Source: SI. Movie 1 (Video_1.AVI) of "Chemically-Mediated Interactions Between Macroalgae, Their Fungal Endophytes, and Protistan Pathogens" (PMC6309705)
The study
The authors isolate fungi living inside brown seaweeds, extract and purify the compounds these fungi make, and test whether the compounds affect infection of algae by protistan pathogens. They also test them on the red seaweed Pyropia yezoensis (nori, or laver).

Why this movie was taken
It is part of the tests on nori. A gametophytic blade of P. yezoensis infected with the oomycete Olpidiopsis pyropiae was given pyrenochaetic acid C, a compound purified from the endophytic fungus Phaeosphaeria sp. AN596H, at 1 µg/mL (the methods give 1% DMSO as solvent). Infected areas were watched under an Olympus BX53 light microscope for 10 min immediately after addition. Single colour view; no fluorescent marker is described, so colours are those of the specimen. Red arrows mark cells with Olpidiopsis zoosporangia. No untreated control is shown. Playback is 5.5 times real speed; the frame interval is not stated and no clock is printed. Scale bar 20 µm.

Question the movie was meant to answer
After the compound is added, do the pathogen's zoosporangia and the surrounding algal cells change, and if so how, when and where?

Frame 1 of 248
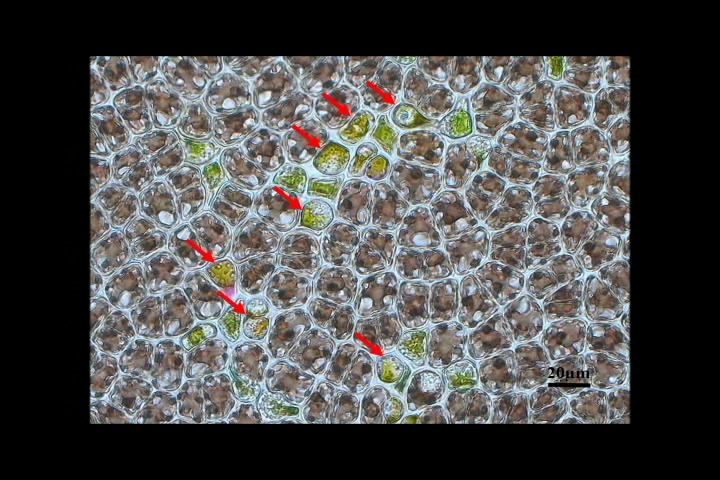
This is a *Pyropia* gametophyte blade, a single layer of cells embedded in thick polysaccharide walls. Most cells look intact: their lobed plastids fill them and keep the dark tone of chlorophyll combined with phycobiliproteins, with clear, probably vacuolar, spaces between the lobes.

Scattered among them are small clusters of infected or dying cells. These have lost the phycobiliprotein tone, so chlorophyll and its breakdown products dominate, and some plastids have shrunk from the wall. A pink patch between two arrowed cells is probably water-soluble phycoerythrin leaking from a ruptured host cell.

*Olpidiopsis* is known to infect by zoospores that encyst on the wall and penetrate a cell. The parasite then grows inside, consuming the host, and the whole thallus becomes a zoosporangium that discharges new swimming spores. The clustering fits such short-range spread. The seven arrowed sites differ: several hold rounded, granular bodies beside plastid remnants, while one contains a clear, ring-like vesicle, so they may be at different stages.

The experiment asks whether pyrenochaetic acid C disrupts these sporangia while sparing neighbouring algal cells. Filming began immediately after addition, so this frame is the earliest reference, not an untreated one. No discharge is evident, and a still image cannot show which sporangia are alive.

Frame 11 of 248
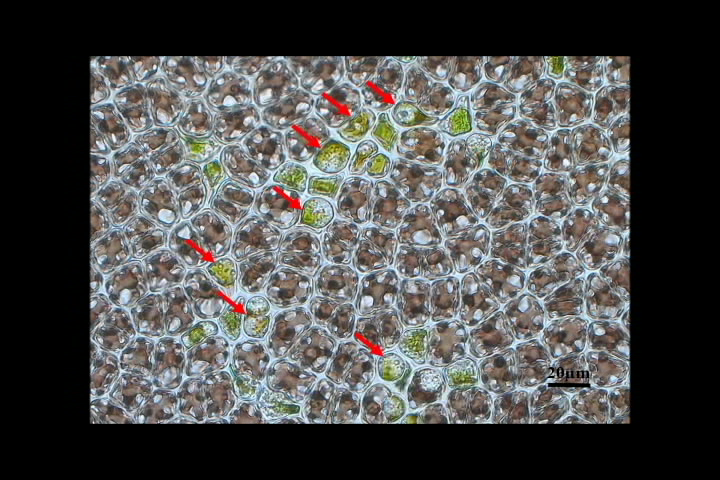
The pool of pink pigment between the two neighbouring arrowed cells has dispersed, losing half its strength within about five frames and essentially gone by now. This supports its being water-soluble phycoerythrin: a finite amount escaped from a damaged host cell, then diffused through the hydrated wall matrix into the medium without being replenished. The leak was already present at the first frame, so it cannot be credited to pyrenochaetic acid C. Handling, solvent or the infection itself could have ruptured the cell.

The arrowed sporangia remain in place, with no burst or zoospore release evident. Several lose their yellow-brown cast, most strongly the one beside the former leak, then the lowest one, whose clear vesicles now stand out. Intact *Pyropia* cells keep their tone over the same frames and focus barely changes, so the infected cells really are losing pigment, probably residual phycobiliproteins. Whether the compound causes this cannot be told. Neighbouring intact cells keep their dark, lobed plastids and wall contact, showing no immediate general toxicity. One large cell bordering the upper cluster is slightly swollen already, by several percent in projected area.

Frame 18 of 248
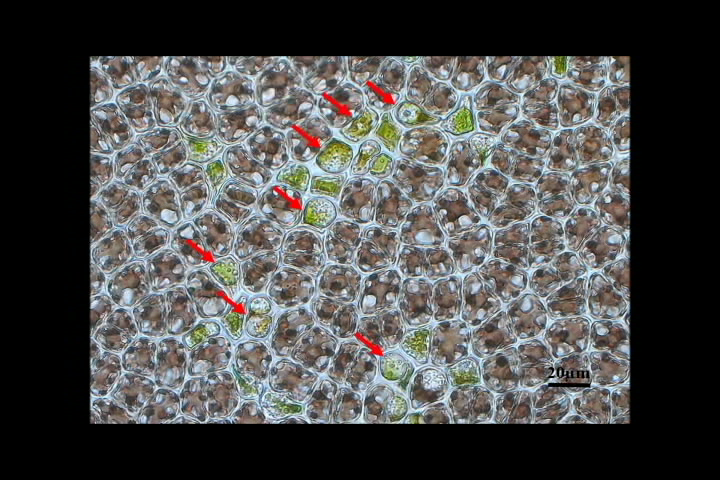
The arrowed infected cells continue to lose their residual brownish cast, leaving a paler, chlorophyll-dominated tone with more distinct clear vesicles and granules. This is clearest in the mid-left arrowed cell, and weaker in the large cell of the upper cluster and in the paired bodies below the mid-left cell. The loss is gradual, with no sudden step. Remaining phycobiliproteins may be washing out of host plastids whose membranes no longer hold them, while membrane-bound chlorophyll stays behind.

Focus holds steady and intact host cells keep their tone, so the fading belongs to the infected cells. Some of those cells also begin to round up: the lowest sporangium and the upper of the paired bodies gain several percent in projected area. Leaky membranes would let the parasite or host remnant take up water, so this may be early swelling. No sporangium clearly bursts, collapses or releases zoospores.

Intact *Pyropia* cells, including those bordering infected ones, keep their dark plastids and wall contact. The contrast fits greater permeability in already damaged cells, but without an untreated control it could be continuing decay, solvent or pyrenochaetic acid C.

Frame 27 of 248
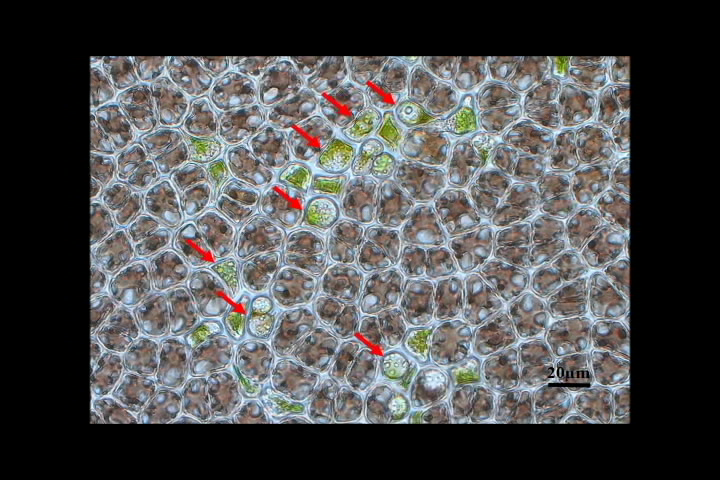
The damage stays concentrated in infected and dying cells, and the mid-left arrowed cell is the first arrowed one to fail. Its pale, smooth, vesicle-dotted contents swell and round up at about frames 20–22, then abruptly turn coarsely granular and occupy a narrower, angular space by frame 24. Water entry followed by membrane rupture and loss of turgor would give this order. Cleavage into spores is less likely: related oomycete parasites do turn granular before cleavage (PMC6286980), but no zoospores appear or emerge here.

The other arrowed bodies go the opposite way for now. The lowest sporangium and the paired bodies stay whole, with rounded outlines and distinct vesicles. Beside the upper cluster, the large unarrowed cell that looked much like its neighbours at the start is swelling, with a rounded clear compartment growing inside it while its plastid turns browner.

Focus drifts across the whole blade late in this period, so sharp rims and compact-looking plastid remnants may be optical. Most *Pyropia* cells keep their dark, lobed plastids, suggesting no general host collapse. Selective injury by pyrenochaetic acid C remains possible, but continuing decay or solvent could also explain these changes.

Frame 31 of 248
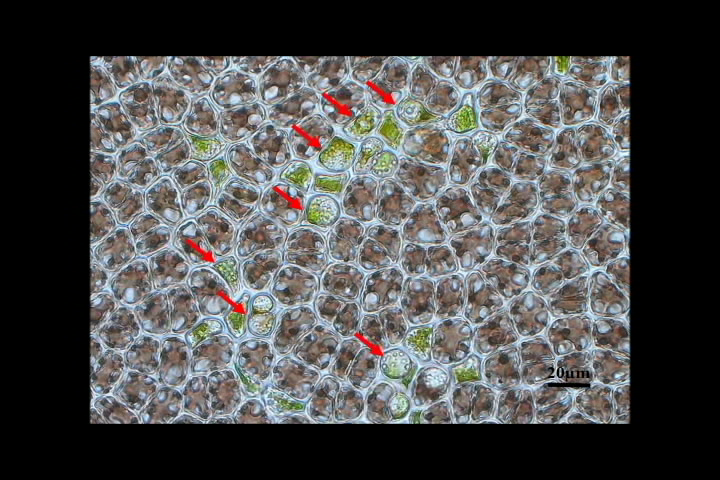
The infected cells are swollen but holding, with no sporangium rupturing, emptying or releasing zoospores. The lowest sporangium is now rounder and about a tenth wider than at frame 11, with clear vesicles ringing its edge, so water has probably been entering it. Its vesicles sharpen abruptly at the end of the interval, as do those of its unarrowed rounded neighbour. Walls and plastids of intact *Pyropia* cells sharpen at the same moment, so a focus shift explains that step better than new vacuoles forming in the parasite.

The mid-left arrowed cell remains coarsely granular and narrow at this second focal level, which makes the change in its contents more credible, though not its cause. The topmost arrowed body, which held a single ring-like vesicle, is also at its broadest.

Bordering host cells mostly retain dark, lobed plastids. Any effect of pyrenochaetic acid C on most sporangia is therefore not immediate lysis; slower loss of viability would not necessarily be visible.

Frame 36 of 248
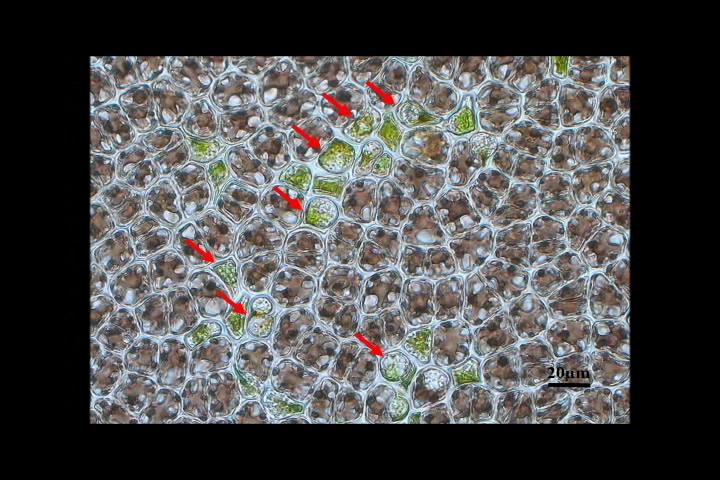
Individual infected cells now lose internal organisation. The lowest arrowed sporangium kept its ring of clear vesicles early in the interval, then lost it abruptly at about frame 34, leaving uneven contents inside an outline that is still broad and rounded. The ring-like vesicle of the topmost arrowed body breaks up over the same few frames, also without shrinkage yet. At almost the same time, the vesicle-filled, unarrowed body in the upper cluster goes further and shrinks to a smaller, angular remnant. Nearby intact *Pyropia* cells change far less, so focus alone is an unlikely explanation.

The parasite's inner membranes probably fail first, letting vacuoles merge with the cytoplasm while the outer membrane still holds turgor. Related oomycete parasites rearrange their cytoplasm before spore cleavage (PMC6286980), but no discrete spores or discharge are visible here.

The response is uneven: the rounded body below the lowest arrowed sporangium stays whole. Neighbouring host cells keep their plastids and wall contact. This strengthens the case for selective injury, although pyrenochaetic acid C cannot be separated from solvent or ongoing decay.

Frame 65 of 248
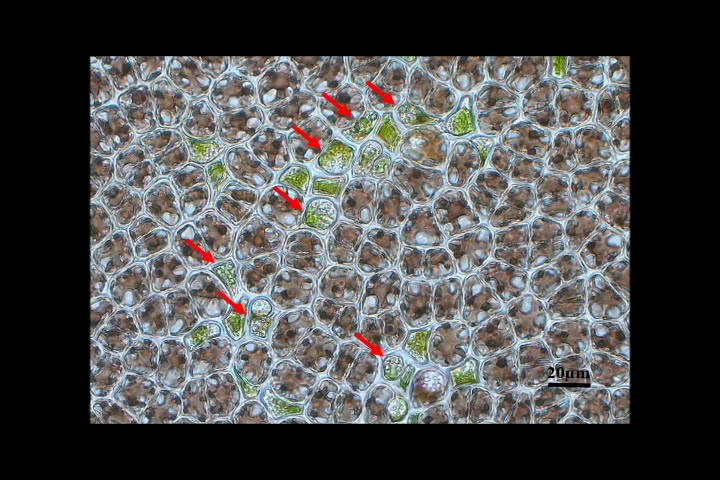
The infected cells now collapse one by one, each abruptly and at its own time. The lowest arrowed sporangium and the topmost arrowed body, whose vesicles had just broken up, contract at about frames 37–40, the former from a broad rounded body to a compact granular mass with a clear gap inside the wall. The second arrowed body of the upper cluster darkens and rearranges at about frames 40–46. The lower of the paired bodies then turns coarse and swells by roughly a fifth at about frames 50–54, and shrinks by more than a third within a few frames near frame 58. This sequence points to failing inner membranes and water uptake, then rupture of the outer membrane and loss of turgor. No spores emerge.

The unarrowed rounded cell beside the lowest sporangium gradually gains a faint pink-purple tint around its vesicles. Phycoerythrin is probably escaping from that host cell's plastid remnants while still held within its wall, a new permeability failure.

The two larger arrowed bodies nearer the middle stay rounded, and most intact *Pyropia* cells keep their plastids. The large unarrowed cell by the upper cluster keeps swelling without bursting. Damage therefore falls mainly on infected cells, but its link to pyrenochaetic acid C remains unproven without a control.

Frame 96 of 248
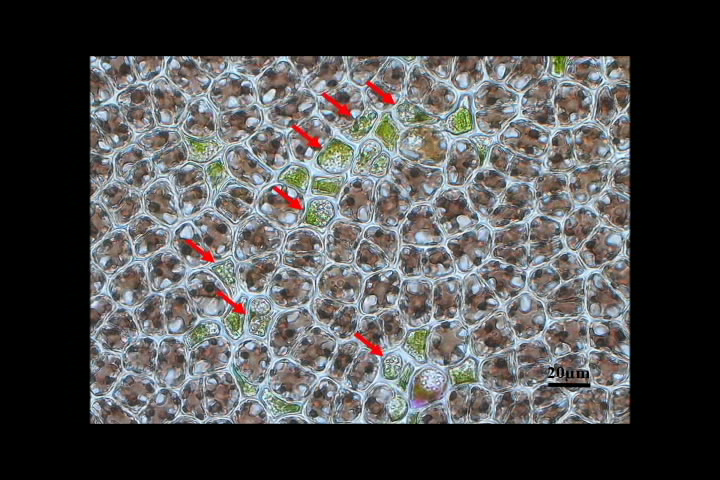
The wave of failure now reaches infected cells that had held out. The arrowed sporangium just below the upper cluster loses its clear vesicles to a coarse granular mass in one step at frame 69 while still rounded, then pulls in to an angular outline from about frame 82. The upper of the paired bodies keeps its bright vesicles until frame 94 and turns dull and granular in the next frame, but has not yet shrunk. Loss of vesicles thus comes before loss of volume in both the sporangium below the cluster and the earlier failures, as if inner membranes give way before the outer one. No zoospores emerge.

The large unarrowed cell in the upper cluster stays domed and swollen, with a brownish plastid mass beside clear compartments; it has neither burst nor flattened. Beside the lowest sporangium, the tinted cell deepens in colour and, from about frame 89, spills pink pigment at its edge, so phycoerythrin confined earlier is now escaping. This repeats the first frame's leak, showing that rupture continues after treatment began.

The largest arrowed body still looks broad, and most intact *Pyropia* cells keep their plastids, even beside collapsed ones. Whether this selectivity reflects pyrenochaetic acid C, solvent or the fragility of infected cells remains open.

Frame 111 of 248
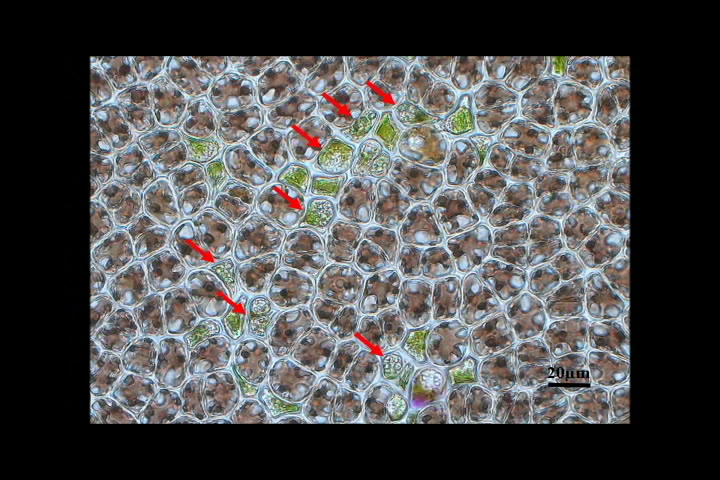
Collapse continues quietly here. The upper of the paired bodies, already granular, slowly draws in, losing about a sixth of its projected area with no sudden step. A gradual withdrawal suggests that water leaks out of a failed membrane, rather than a single burst.

The ruptured host cell beside the lowest sporangium keeps releasing pigment: the dense purple pool along its lower edge grows by about half. Phycobiliproteins are probably draining from failing plastid remnants and collecting in a confined space by the wall faster than they disperse. Unlike the leak in the first frame, which only faded, this one is still being fed.

The lower of the paired bodies and the mid-left arrowed cell stay granular inside their walls. They show no lasting re-expansion, which fits irreversible loss of turgor better than a passing osmotic response. Focus softens and recovers over these frames, so the changing vesicle rims in the large brownish cell of the upper cluster need not be real.

The largest arrowed body remains broad, no zoospores emerge, and most intact *Pyropia* cells keep their plastids. Selectivity largely holds, but its cause is no clearer.

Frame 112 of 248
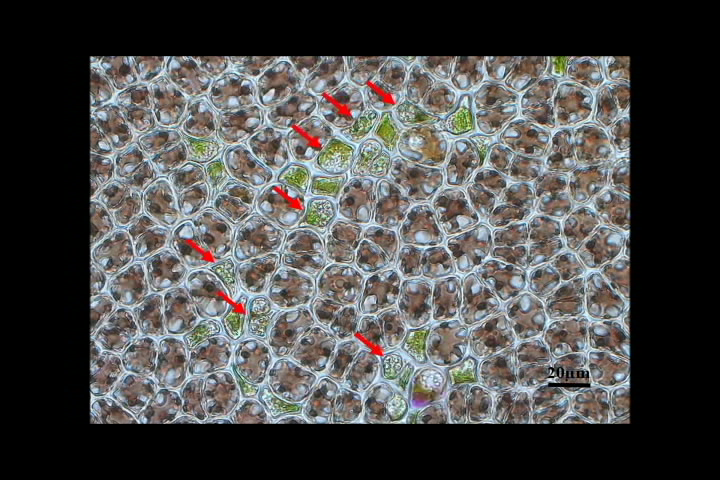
The infected cells do not visibly change over this single-frame step. The paired bodies and the mid-left arrowed cell keep the same granular remnants inside their walls, and the largest arrowed body in the upper cluster stays broad. No sporangium opens or releases zoospores. Walls and plastids soften or sharpen slightly across healthy and infected *Pyropia* cells alike, so this is a focus change rather than a cellular response.

The phycoerythrin pool beside the lowest sporangium persists along the same edge of its ruptured host cell. It looks marginally lighter, but too little to show that release has stopped or that the pigment is clearing.

One frame would reveal an abrupt failure, which is absent, but is too short to show the slow withdrawal of the upper paired body. It says nothing new about whether pyrenochaetic acid C is the cause.

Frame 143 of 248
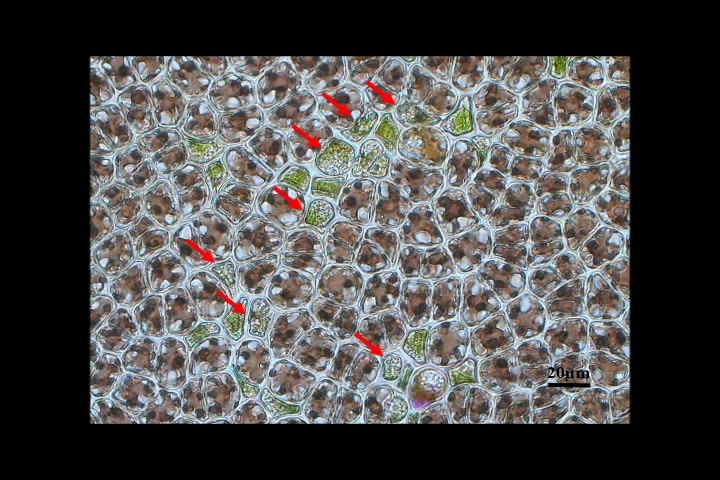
The last large holdouts now take the first step toward failure. In the largest arrowed sporangium, the pale vesicle-dotted region turns evenly and coarsely granular at about frame 139, and its outline swells slightly in the same step. The rounded body below the lowest sporangium also becomes granular and a little broader at about that time. Healthy cells keep the same sharpness then, so this is not a focus effect. Granulation with swelling came before collapse in the lower of the paired bodies too, so inner membranes have probably failed while the outer one still holds.

The upper of the paired bodies finishes its slow withdrawal by about frame 125 to an angular remnant inside its wall, and the mid-left arrowed cell stays shrunken, so neither regains turgor.

The ruptured host cell beside the lowest sporangium still holds phycoerythrin along its lower edge, though the pool has lost roughly a third of its strength. Outflow now exceeds release from its plastids.

Intact *Pyropia* cells mostly keep their lobed plastids, clear vacuoles and wall contact, even bordering collapsed cells. No zoospores emerge, so successful discharge remains a poor explanation for the shrinkage. The contrast does not show that pyrenochaetic acid C caused the injury.

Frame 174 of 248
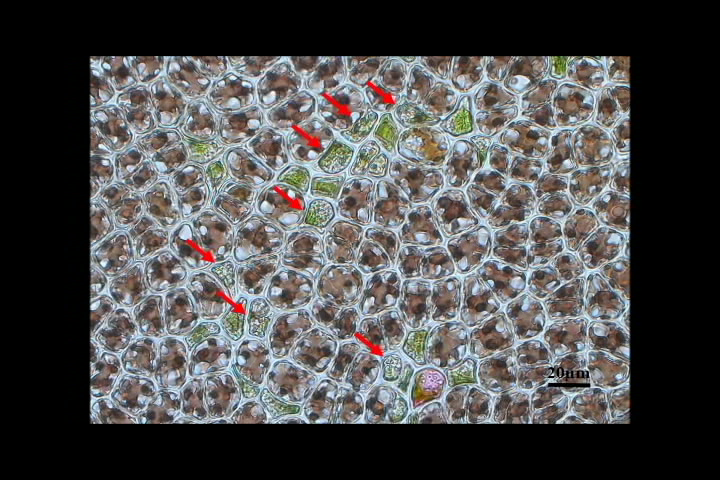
The last large arrowed holdout now fails. The largest sporangium stays granular and swollen until about frame 156, then contracts within two or three frames toward a smaller, angular mass with about a third less area. Its vesicular neighbour gives way in two steps at the same time, at frames 155 and 158, and the granular body below the lowest sporangium narrows partly at about frame 152. Intact *Pyropia* cells beside them do not shrink and focus is steady, so these are local losses of turgor.

In the leaking host cell, the plastid remnants abruptly lose their dark tone at about frames 150–152. The pool along the lower edge empties by frame 158, the pale vesicular body turns pink over the next frame or two, and the cell outline then pulls inward by roughly a sixth. I earlier treated this body as part of the host, but it is more likely a parasite sporangium whose membrane had kept phycoerythrin out. Phycoerythrin is a large protein complex, so its entry would mean a gross membrane breach, much like failure to exclude a vital dye. Pigment lying over the body remains possible.

No zoospores emerge. Membrane failure now looks likelier than spore cleavage, though its link to pyrenochaetic acid C still needs a control.

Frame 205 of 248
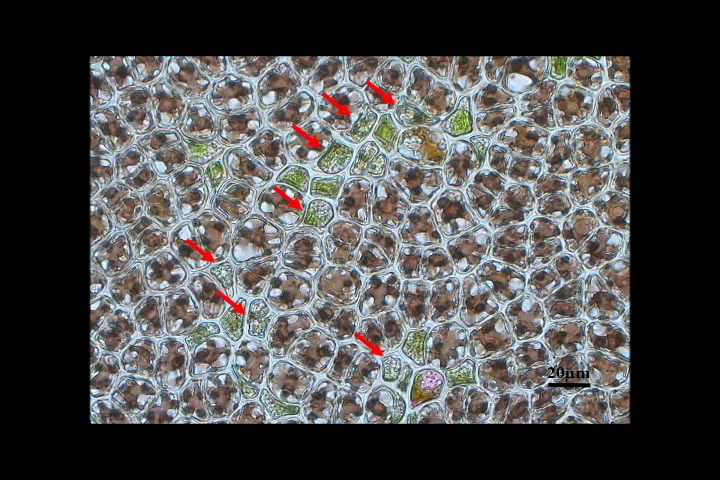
The rounded, granular body below the lowest arrowed sporangium completes its collapse. It is still broad at frame 195, then shrinks within about three frames to a thin crescent pressed against one side of its wall as the neighbouring cell bulges into the space. This is the same abrupt loss of turgor, long after its contents first turned granular, so the outer membrane can evidently hold for some time after the interior fails.

The pink parasite body in the leaking host cell keeps its size and rounded shape, and its tint fades by about a quarter, probably as phycoerythrin diffuses away. If the pigment did enter, permeability failed without immediate collapse of the body, perhaps because its own wall or gelling cytoplasm holds it up.

Two apparently uninfected *Pyropia* cells develop much larger clear, vacuole-like spaces: one near the mid-left arrowed sporangium and one at the upper edge of the blade area. Both enlargements persist after focus, which softens mid-interval, is restored, so water uptake into host vacuoles is likely.

The other arrowed sporangia remain shrunken and granular, with no recovery or zoospore release. Most intact cells keep their lobed plastids and wall contact, but injury is no longer clearly limited to infected cells, and pyrenochaetic acid C is still an unproven cause.

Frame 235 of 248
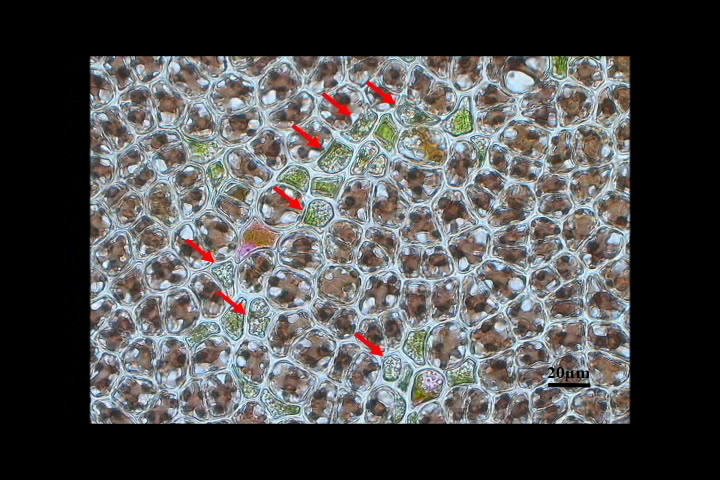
An apparently intact *Pyropia* cell swells and then dies by sudden rupture, the clearest exception to selective injury. This unarrowed cell, near the mid-left arrowed sporangium, expands by about a quarter in projected area as its clear vacuole-like spaces fill out and press its plastid toward the middle. At frame 232 the spaces merge and the plastid swings to one side; one frame later the cell has collapsed to a small, orange-brown remnant with phycoerythrin pooling at one corner. The cell below rounds up into the vacated space, as expected when a turgid neighbour is no longer pushed back.

Focus is steady throughout, so the swelling is real: water uptake, probably failure of the vacuole membrane, then of the plasma membrane. The infected cells failed in a similar order. An early, hidden infection could have weakened this cell, but no parasite is recognisable. Compound, solvent or illumination stress are alternatives.

The upper-edge cell's clear space also keeps growing without rupture. The pink parasite body grows paler, probably losing phycoerythrin by diffusion. Other sporangia remain shrunken without discharging zoospores, and most *Pyropia* cells stay intact.

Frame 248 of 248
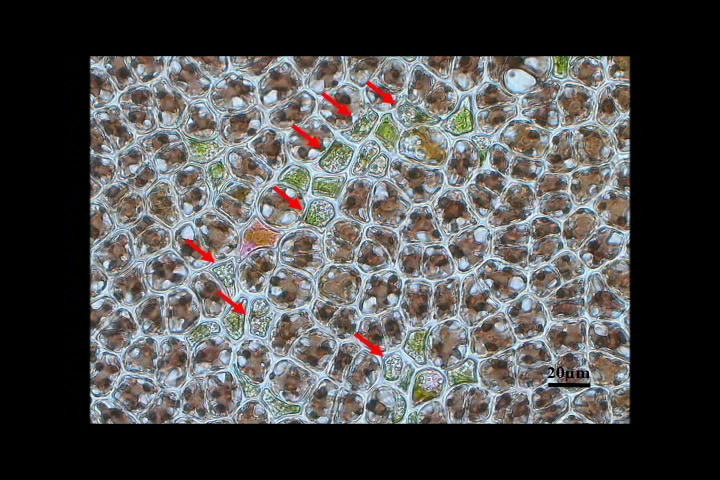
The freshly ruptured *Pyropia* cell does not recover. Its phycoerythrin pool weakens over the first few frames and then holds as a smaller pink corner, while the compact orange-brown remnant stays the same size and the neighbour below stays bulged into the vacated space. Such persistence fits irreversible membrane failure, with a quick loss of soluble pigment through the wall followed by slower release from the remnant. The pink parasite body beside the lowest sporangium keeps its shape and is now almost pale, though focus shifts at the very end. The upper-edge cell's clear space is still enlarging.

The arrowed sporangia finish as granular, shrunken bodies, with no regained turgor and no zoospore release. Across the movie, infected cells failed asynchronously, and in several, vesicles were lost and the body swelled before it shrank. Most host cells kept their plastids and wall contact, but one burst, one by the upper cluster became swollen and disorganised, and a few others look browner with less distinct lobes. This fits preferential membrane damage to parasite-bearing cells, which pyrenochaetic acid C may cause. Showing that would need untreated and solvent-only blades, and a viability test would show whether the shrunken sporangia are dead.

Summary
*Olpidiopsis* grows inside *Pyropia* cells, turning each into a sporangium held among turgid, walled neighbours. Neither frame interval nor playback rate is known, so frames cannot be turned into minutes: the authors' caption puts collapse a few seconds after treatment, while the methods give 10 min of watching. By about frame 22, infected cells had lost their yellow-brown cast, probably residual phycobiliproteins, while intact cells kept their tone. Several sporangia then swelled, lost their vesicles to coarse granular contents, and shrank, each at its own time: the mid-left at frames 22–24, the topmost and lowest at 37–40, the lower of the pair near 58, the one below the upper cluster from 82, the upper of the pair slowly over 96–125, the largest at 156–158, and an unarrowed body below the lowest at 195–198. A leaking host cell was tinted by frame 65 and pooled phycoerythrin from about frame 89; the pool emptied by frame 158, just as the parasite body inside turned pink. None re-expanded or visibly released zoospores. Most host cells kept their plastids, but one swelled and burst at frame 233. Water uptake, then loss of membrane integrity and turgor, explains this best.

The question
Partly answered. Zoosporangia do change after addition: they lose vesicles, become granular and shrink, mainly over frames 22–198; compare frames 31, 96 and 174. Most surrounding algal cells keep lobed plastids and wall contact to frame 248, so injury falls preferentially on infected cells. It is not fully selective: one apparently intact cell ruptured at frame 233, a large cell bordering the upper cluster swelled by about a quarter and became brownish and disorganised, and a few others look browner by the end. The movie cannot show that pyrenochaetic acid C is the cause, because no untreated or solvent-only blade is shown, nor that shrunken sporangia are dead.

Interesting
1. Collapse comes in two steps. Contents turn granular and several bodies swell, then shrink after a delay: about 5 frames in the lowest, 7 in the lower of the pair, 13 below the upper cluster and 18 in the largest. This suggests that vacuole membranes fail before the outer membrane. Order: confident; mechanism: moderate. Test: membrane dyes, with osmotically balanced medium and solvent controls.

2. Phycoerythrin appears to enter one parasite body at frames 158–159, as the outside pool runs out, yet the body keeps its shape to the end. Because the protein is large, this could mean a gross membrane breach without collapse. Confidence is low to moderate, since pigment may overlie the body. Test: confocal phycoerythrin autofluorescence with a membrane-impermeant dye.

3. Some uninfected-looking cells develop larger clear spaces. One expanded by about a quarter over frames 205–231, its spaces merged at 232 and it burst at 233; another at the upper edge was still enlarging at 248. This could be delayed host toxicity, solvent or light stress, or hidden infection. Enlargement is clear at steady focus; the cause is unknown. Test: longer imaging of uninfected blades across doses and light levels, plus parasite staining.

